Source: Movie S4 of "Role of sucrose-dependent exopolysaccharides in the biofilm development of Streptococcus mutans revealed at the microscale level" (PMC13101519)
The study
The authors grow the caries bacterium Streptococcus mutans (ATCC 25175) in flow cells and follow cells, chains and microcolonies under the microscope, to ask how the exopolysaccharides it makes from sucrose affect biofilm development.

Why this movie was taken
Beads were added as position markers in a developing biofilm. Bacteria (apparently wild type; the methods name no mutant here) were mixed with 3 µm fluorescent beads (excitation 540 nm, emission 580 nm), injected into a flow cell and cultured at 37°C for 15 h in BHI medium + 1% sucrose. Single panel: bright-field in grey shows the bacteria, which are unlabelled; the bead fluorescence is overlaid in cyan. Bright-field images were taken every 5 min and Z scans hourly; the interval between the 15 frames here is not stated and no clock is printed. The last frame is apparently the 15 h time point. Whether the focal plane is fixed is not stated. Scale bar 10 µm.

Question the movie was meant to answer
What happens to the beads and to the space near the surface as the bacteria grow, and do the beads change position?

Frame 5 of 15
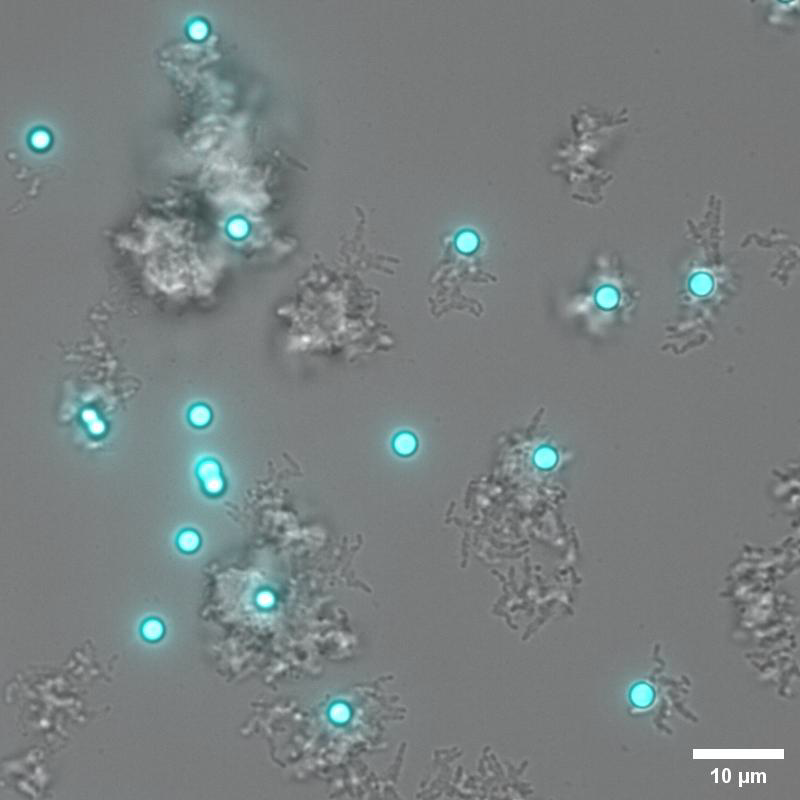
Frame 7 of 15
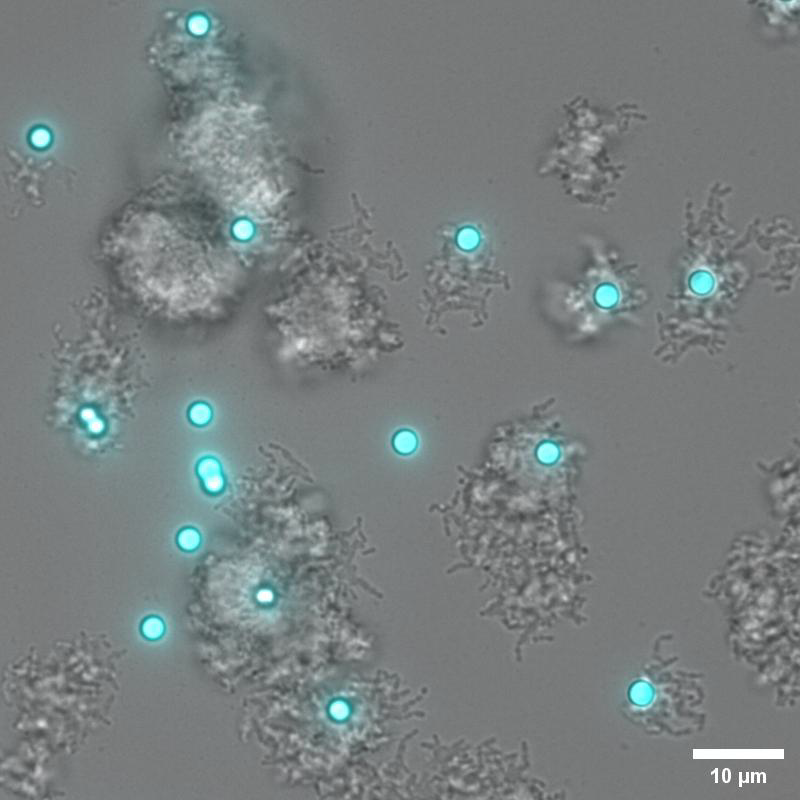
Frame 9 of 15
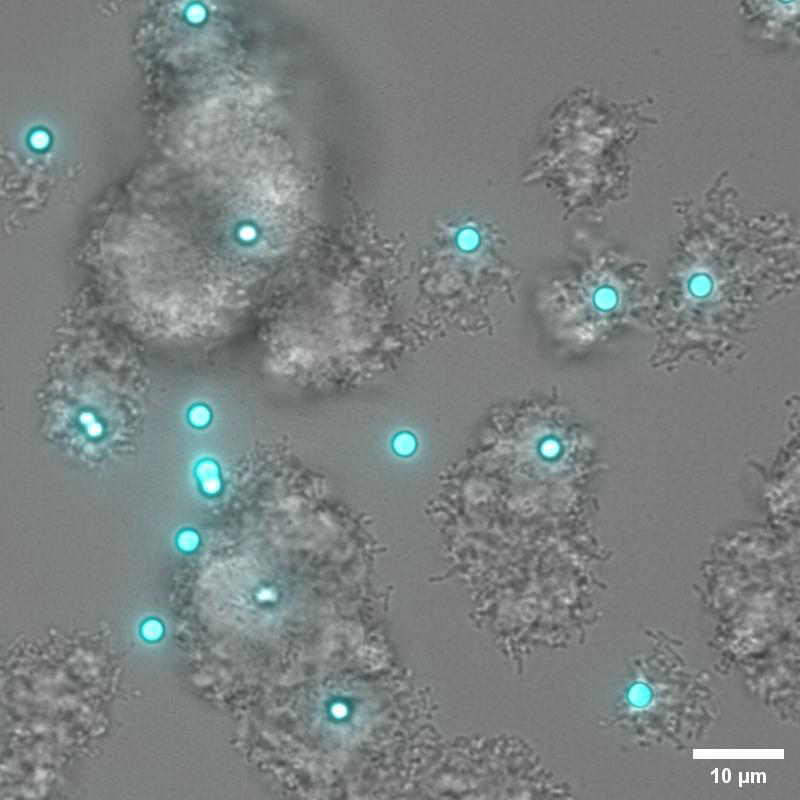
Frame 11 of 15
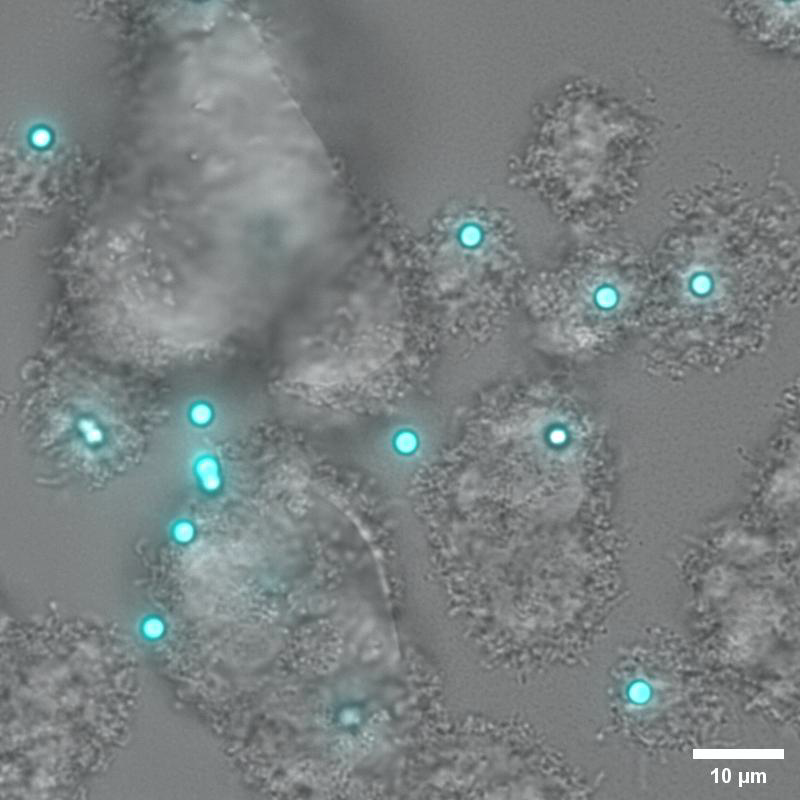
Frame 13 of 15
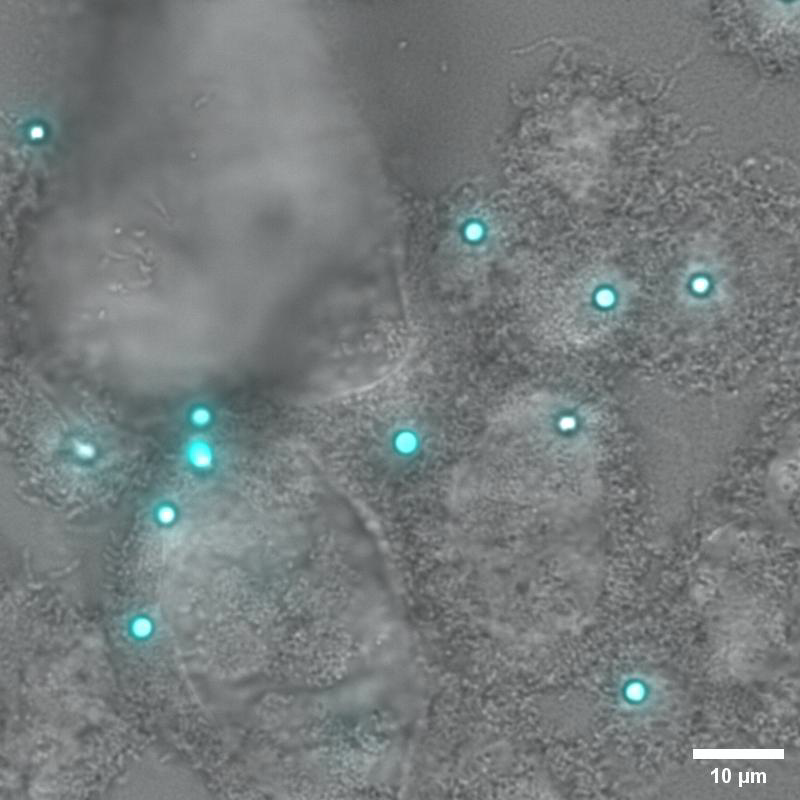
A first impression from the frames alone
Beads leave focus before the cells around them do, suggesting two stages: growth under the bead, then peeling of the base. Seen: the bead in the lower-left colony develops a distorted core several frames before that colony's basal cells lose texture. The bead between the lobes has a core and dark ring in frame 9 and is blurred in frame 10, when many cells around it are still resolvable. The centre-right bead has a core from about frame 9, and the small right-hand colony beads have cores in frames 13-14, while basal cells there stay sharp. A fixed focus with the base peeling should blur cells and beads together. Inference: dividing cells first wedge beneath the bead and jack it off the glass, and only later does the cohesive base detach. The bead record would then mix two lifting processes, so bead height alone would overestimate early detachment.

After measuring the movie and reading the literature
A few beads rise before their colony peels
In one growing colony of the caries bacterium, a marker bead left focus about seven to eight hours before the colony base left the glass and ended with many layers of cells below it, but most of the 15 beads rose at nearly the same time as the cells around them.

The test that would settle this, hourly depth scans with labelled cells, is not in the released files. What pushes a bead upward is therefore untested. What can be counted is when each bead leaves focus, when its neighbouring cells do, and what lies under it at 15 h.

The counts narrow the first reader's claim. On a loose measure, 3 of 15 beads leave focus 6-8 h before the cells around them; the other 12 lead by only 1-3 h. On a stricter measure only 2 of 15 lead by three hours or more, and 11 lead by nothing. The bead between the lobes blurs almost together with its nearest cells, and the small right-hand colonies show no clear lead. The bright core used as a cue is unsafe: an isolated bead at the left edge has one from frame 1, because the field is tilted.

Focus itself is steady: a bare bead keeps the same ring through frame 14, and some chains on the glass are sharp at frame 15.

The lower-left bead is the clear case. Its fluorescence spreads by frame 6, while its cells stay resolvable until frame 13, and at frames 11-13 sharp cells fill the spot below it. In the 15 h depth scan of the same field, cells lie at least eight steps directly beneath this bead, the lower bead and the bead between the lobes: 3 of 8 measured. Under the other five, including the centre-right bead, nothing is resolved that deep; closer cells are hidden by the bead's own halo. The initially bare bead hangs over clear liquid. Beads that rose earlier sit farther above the surrounding underside (Spearman -0.92 to -0.96, eight beads; -0.88 to -0.97 with suspect or extreme beads dropped), but rims inflate some of these distances and all beads share one field.

The source paper already plots bead heights. In Fig. S8b one bead is near 1 µm at 4 h and 3 µm at 8 h, while most stay at zero to 12 h. Its text says beads stayed on the surface until colonies collided, and credits buckling. That fits most beads here, not easily the early one. Fig. 2 separately reports multilayer growth from about 7 h, an ordinary source for early rise.

My conclusion: one bead clearly, and two more possibly, rose before the base peeled. Cells beneath some beads are seen. Active jacking off the glass is not shown: a bead may have landed on cells, been dragged up a colony side, or had cells fill in below. This is a modest caution about the earliest bead heights, and it does not challenge the late lifting.

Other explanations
1. Single-stage lifting, bead and base together: the best reading for most beads (b3, R1-R3, N_bare, D, E, F, L and the Kpair, about 70%); poor for A (about 10%), because 7-8 h of sharp cells remain and cells lie below it. b3 is mixed: no timing lead, yet cells at least 8 steps below part of its disc, beside a fold in the roof. 
2. Bead started on or in a clump (20-30% for A): A's core at frame 1 is above its left controls D, E, F (250 against 205-218), though L is 252 with no clump. Then cells below thickened, but the bead was never jacked off bare glass. 
3. Cells filled in beneath a bead carried up by its neighbours (about 25% for A): cannot be excluded from hourly unlabelled frames. 
4. Sideways drag: C moves 50 px (about 5.6 µm) by frame 14 and lacks shown cells far below, so dragging up the colony side may explain it (about 40% for C). 
5. Lens effect of overlying cells (about 7%): R1-R3 were surrounded by cells at frames 7-10 with a flat ring image, and A, B_low and C are far off the glass at 15 h. 
6. Focus drift: rejected to frame 14 by N_bare. Field tilt: real, and explains the early cores.
7. Threshold and depth of focus: a 3 µm bead and a dense cell layer lose focus differently; this can create 1-3 h leads, so those are not counted as support.

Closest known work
Nearest opened: PMC13101519, the source (passages and figures). Same: bead heights including one early riser, late lift over a liquid gap, separate multilayer transition. Left as new: in this one field, 3 of 8 measured beads sit over at least 8 steps of cells at 15 h, and 1 of 15 clearly rises hours before its base. 
PMC6453567 (opened, passages): growth stress gives wrinkling then delamination of V. cholerae films on agar; same class as the late lift, no embedded height markers in the passages read. 
PMC5460257 (opened, passages): 1 µm beads spread through bottom and middle layers of P. fluorescens biofilm; microrheology, not rise over time. 
PMC7070081 (abstract only, not opened): S. mutans colonisers growing to 3D microcolonies. 
PMC7925071 (abstract only, not opened): bead tracking over about 20 min in curli biofilms.
Nine searches of titles and abstracts in open papers found no direct precedent; that is weak evidence of absence.

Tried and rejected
First tracking missed the beads because of a label offset, redone. First S5 centring failed for C and R2, redone. Bright core as lift marker rejected (field tilt). Profile matching to the Z-scan saturates beyond about 4 steps and fails on blurred beads, so no full height curve is quoted. Tracks are frozen once a bead vanishes and are not used as motion. 
An earlier version of my report claimed bead-first lifting for three beads and cells below C; a check removed the cells-below part for C (3.9 against 3.1 over liquid) and showed B_low's lead vanishes at strict thresholds. 
My Z-scan heights run about 15-20% above Fig. S8b (about 33 against 28 for bead 3), so I give steps. Annulus offsets are inflated by rims and slope: R3 reads 10.5 though its disc shows nothing 8-11 steps below. The eight beads share one field and some a colony, so the correlation's p value is only indicative.

